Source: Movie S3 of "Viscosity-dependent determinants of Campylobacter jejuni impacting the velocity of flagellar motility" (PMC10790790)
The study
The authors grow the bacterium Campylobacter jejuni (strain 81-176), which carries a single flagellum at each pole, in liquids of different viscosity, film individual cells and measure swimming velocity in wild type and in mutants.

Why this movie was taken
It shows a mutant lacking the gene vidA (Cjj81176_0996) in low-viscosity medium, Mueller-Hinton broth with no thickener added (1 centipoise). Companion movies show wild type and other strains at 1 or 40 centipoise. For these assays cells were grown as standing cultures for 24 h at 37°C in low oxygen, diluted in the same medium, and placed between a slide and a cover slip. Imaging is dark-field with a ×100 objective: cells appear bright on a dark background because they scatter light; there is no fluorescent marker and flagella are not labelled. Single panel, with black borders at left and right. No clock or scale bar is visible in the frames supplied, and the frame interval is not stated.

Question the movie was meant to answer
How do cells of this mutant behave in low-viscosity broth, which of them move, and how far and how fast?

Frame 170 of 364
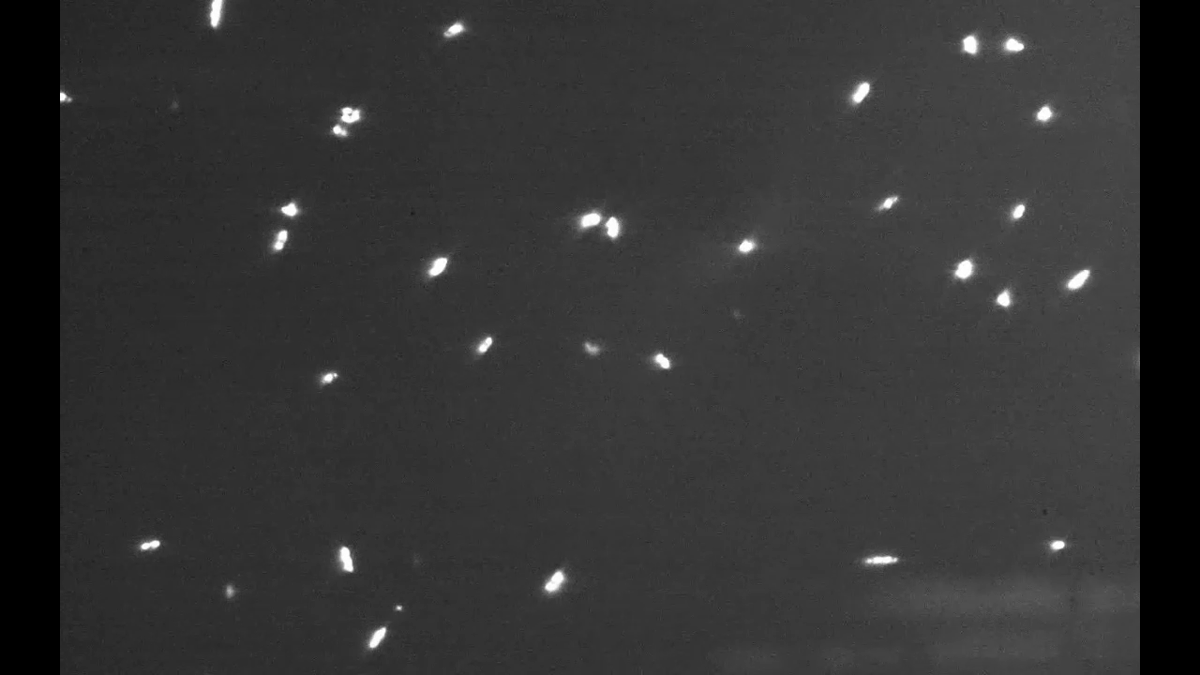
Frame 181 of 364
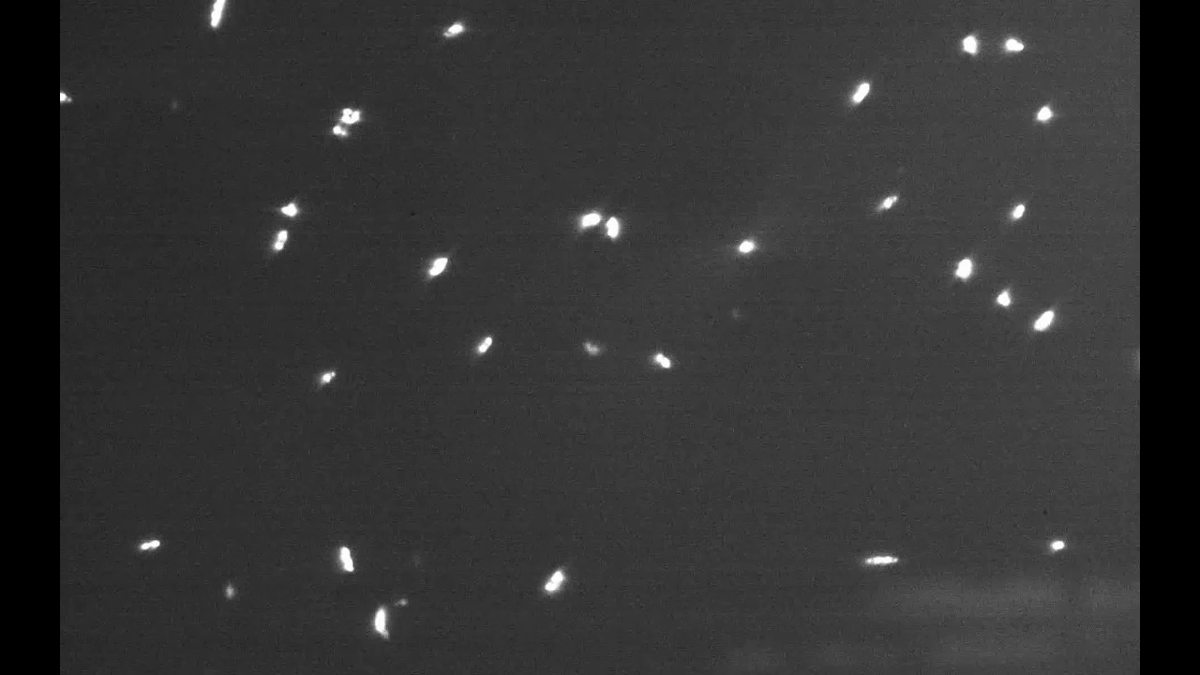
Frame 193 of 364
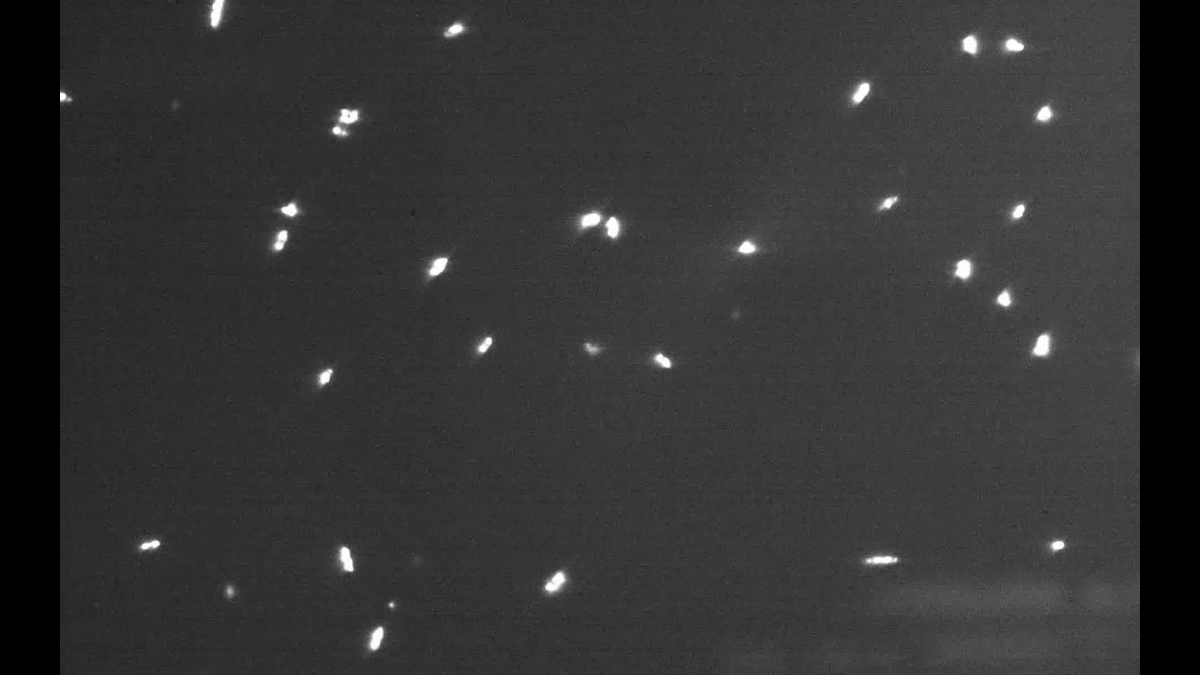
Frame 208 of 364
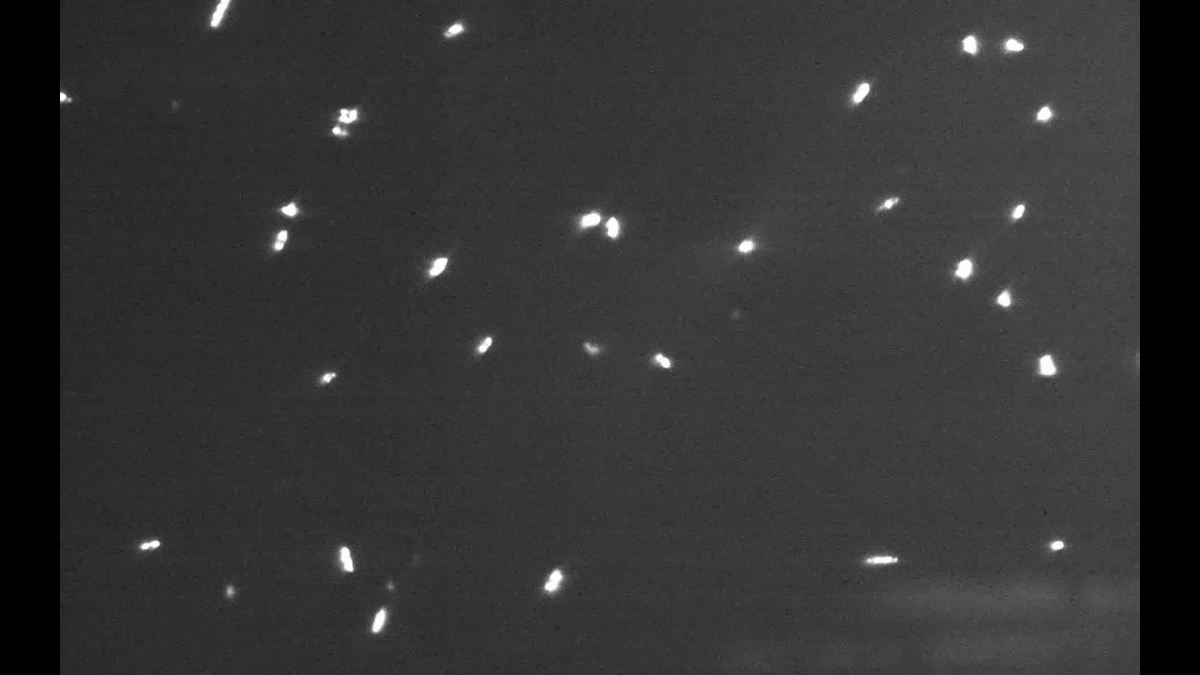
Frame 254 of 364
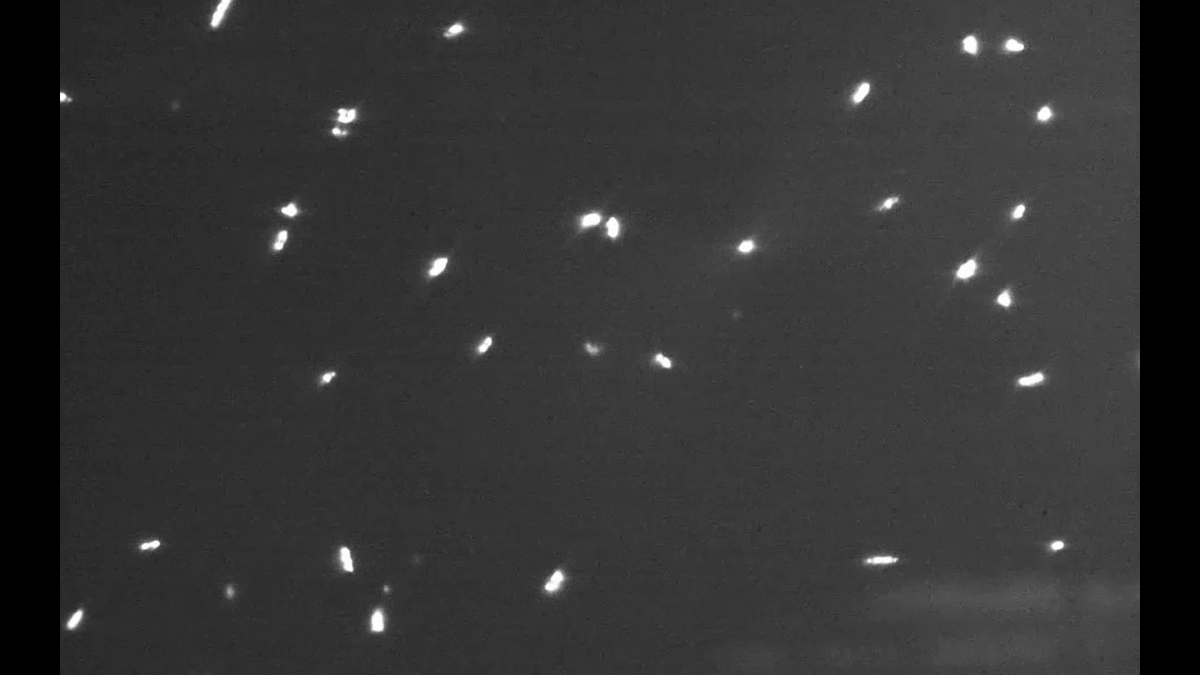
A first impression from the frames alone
The only clear run fades gradually instead of stopping abruptly, and it follows an encounter between cells. Seen: the cell runs obliquely into the field along its long axis. Read roughly off the contact sheets, its pace falls by about a third around frames 170-181, by about two thirds by 187, and to a small fraction by 208-229, before it turns back upward after about 249. The decline spans tens of frames with no obvious collision. Established: a bacterium this small has no inertia, so a gradual slowdown means the thrust or the surrounding flow is fading. Inference: if the cell was swimming, its motor output ran down, through loss of stators, falling ion-motive force or progressive braking. One speculative reading fits this genotype, which swims in thick medium. A cell just released from a joined pair (frames 115-125) would have carried a heavy load, might keep a high-load motor state briefly, and would lose it once alone in thin broth. Against this, the newcomer was already moving before the encounter, and its identity with the runner is unproven. A decaying current is the main alternative, although the tethered rod's companion stayed above the rod instead of being swept along the runner's course.

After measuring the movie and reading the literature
A rare swimming run fades instead of stopping
In a Campylobacter mutant that barely swims in thin broth, the one cell seen making a long fast run slowed over tens of frames rather than at once; why it slowed is untested, and a link to an earlier contact between cells is not supported.

The deciding tests cannot be run on this film: no tracer beads show the flow, flagella are not labelled and the real frame rate is unknown. What follows is a confirmed motion with an untested cause.

A vidA mutant of C. jejuni is almost immobile in thin broth. The single fast run detected in this movie (1 of 1) behaves as the reader said. The cell enters at frame 149, moves along its long axis at about 7 px per file frame until about 170, falls to 3.3 by 178 and 1.5 by 187, and reaches 0.3-0.5 after about 214. Its fall takes 11 file frames against 4 for a synthetic instant stop. Several constant-speed segments fit better than one exponential, so it is prolonged, but not proven smooth.

Self-propulsion that lost thrust is my preferred reading, at about 55%. Alignment with the path while fast supports it. A nearby fixed cell makes surface contact an ordinary alternative. Flow is not excluded: the tethered rod held its lower position at about 163-179, during the fast part and fall, and returned by 181; similar swings at other times and correlations of 0.13 and 0.05 make this weak evidence either way. Two free cells drift up together later. The still background rules out stage movement only. Tilt may add to the slow phase after 190.

A faint streak behind the trailing pole appears as the cell slows, 3.6-4.3 grey levels against 1.6-1.9 ahead. It may be a flagellum. I found it by eye, its windows overlap, other phases reach 3.16 and 3.36, and the slowing S7 cell lacks it; compression trails remain possible.

Memory of a heavy load is poorly supported. The newcomer was fast before contact, the pair left by 125, and the runner's identity is unknown. Fig 3 shows population speed already low at the first measurement after a shift to 1 cP, without resolving seconds.

In four companion movies, 1 of about 17 independent run-to-slow events is as slow, 11 frames, in the VidB overexpressor at 1 cP. The other 16 took 2-6, including an abrupt stop in that same movie. Two cases cannot establish a VidB effect.

The source plots rare fast vidA cells; I found no within-run trace in the parts opened, and Figs 2, 4, 5, 6, 8 and 9 were not opened. The nearest paper opened, PMC7332011, shows C. jejuni halting while it exchanges its wrapped filament. What remains new is one prolonged slowdown of unknown cause, of modest interest.

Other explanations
Surface or near-neighbour contact, about 25%: the path passes close to a fixed cell at 175-181 as speed falls and many cells here are stuck; against, no overlap and later free motion. Decaying local flow, about 15%: the tethered rod swings to its lower position at about 160-163, stays there to 179 and is back by 181, coinciding with the run's fast part and fall; but it makes similar swings at other times and its velocity correlation with the runner is only 0.13 and 0.05, so this is a weak test. After 250 runner and lower-left cell share upward drift (vy correlation 0.33-0.53, vx -0.1 to -0.39). Tilt as main cause, about 5%: length hardly changes before 190. Within the thrust-loss reading, a switch or wrapping transition is more likely than stator loss, energy loss or VidB-linked braking; none is tested. Post-encounter load memory, under 3%: newcomer was fast before contact (104-109), pair leaves by 125, runner enters at 149 with unknown identity; population speeds have already dropped at the first measurement after a 40 to 1 cP shift, though that does not resolve seconds.

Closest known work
Nearest opened: PMC7332011 (passages). Same: strain 81-176, a swimming cell comes to a halt during directional switching, and pgp1 mutants pause. Differs: labelled flagella, viscous media, brief halts. What is left here is one prolonged slowdown in vidA at 1 cP. PMC10790790 (opened in passages): the source; rare fast vidA cells and fast population response to viscosity, no single-run profile. Search abstracts only, not opened: PMC9198570 (R. sphaeroides runs with stops), PMC13188907 (P. aeruginosa low-speed pauses), PMC5514156 and PMC8163892 (load-dependent stators), PMC10140304 and PMC10653909 (c-di-GMP and braking or deceleration).

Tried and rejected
A first detector missed the runner and was replaced by one that finds it and both synthetic cases. A centroid check on stuck cells was contaminated by passing cells and crashed; field registration replaced it, but tests stage shift only. A first lower-left track had gaps, redone in a check. Streak in the slowing S7 cell: 1.42 and 1.52 against 0.85 and 0.89 at the other end, while the earlier fast phase gave 1.01 and 1.93; no filament seen. Identity of the runner with either member of the pair: not testable, out of view for about 24 frames.

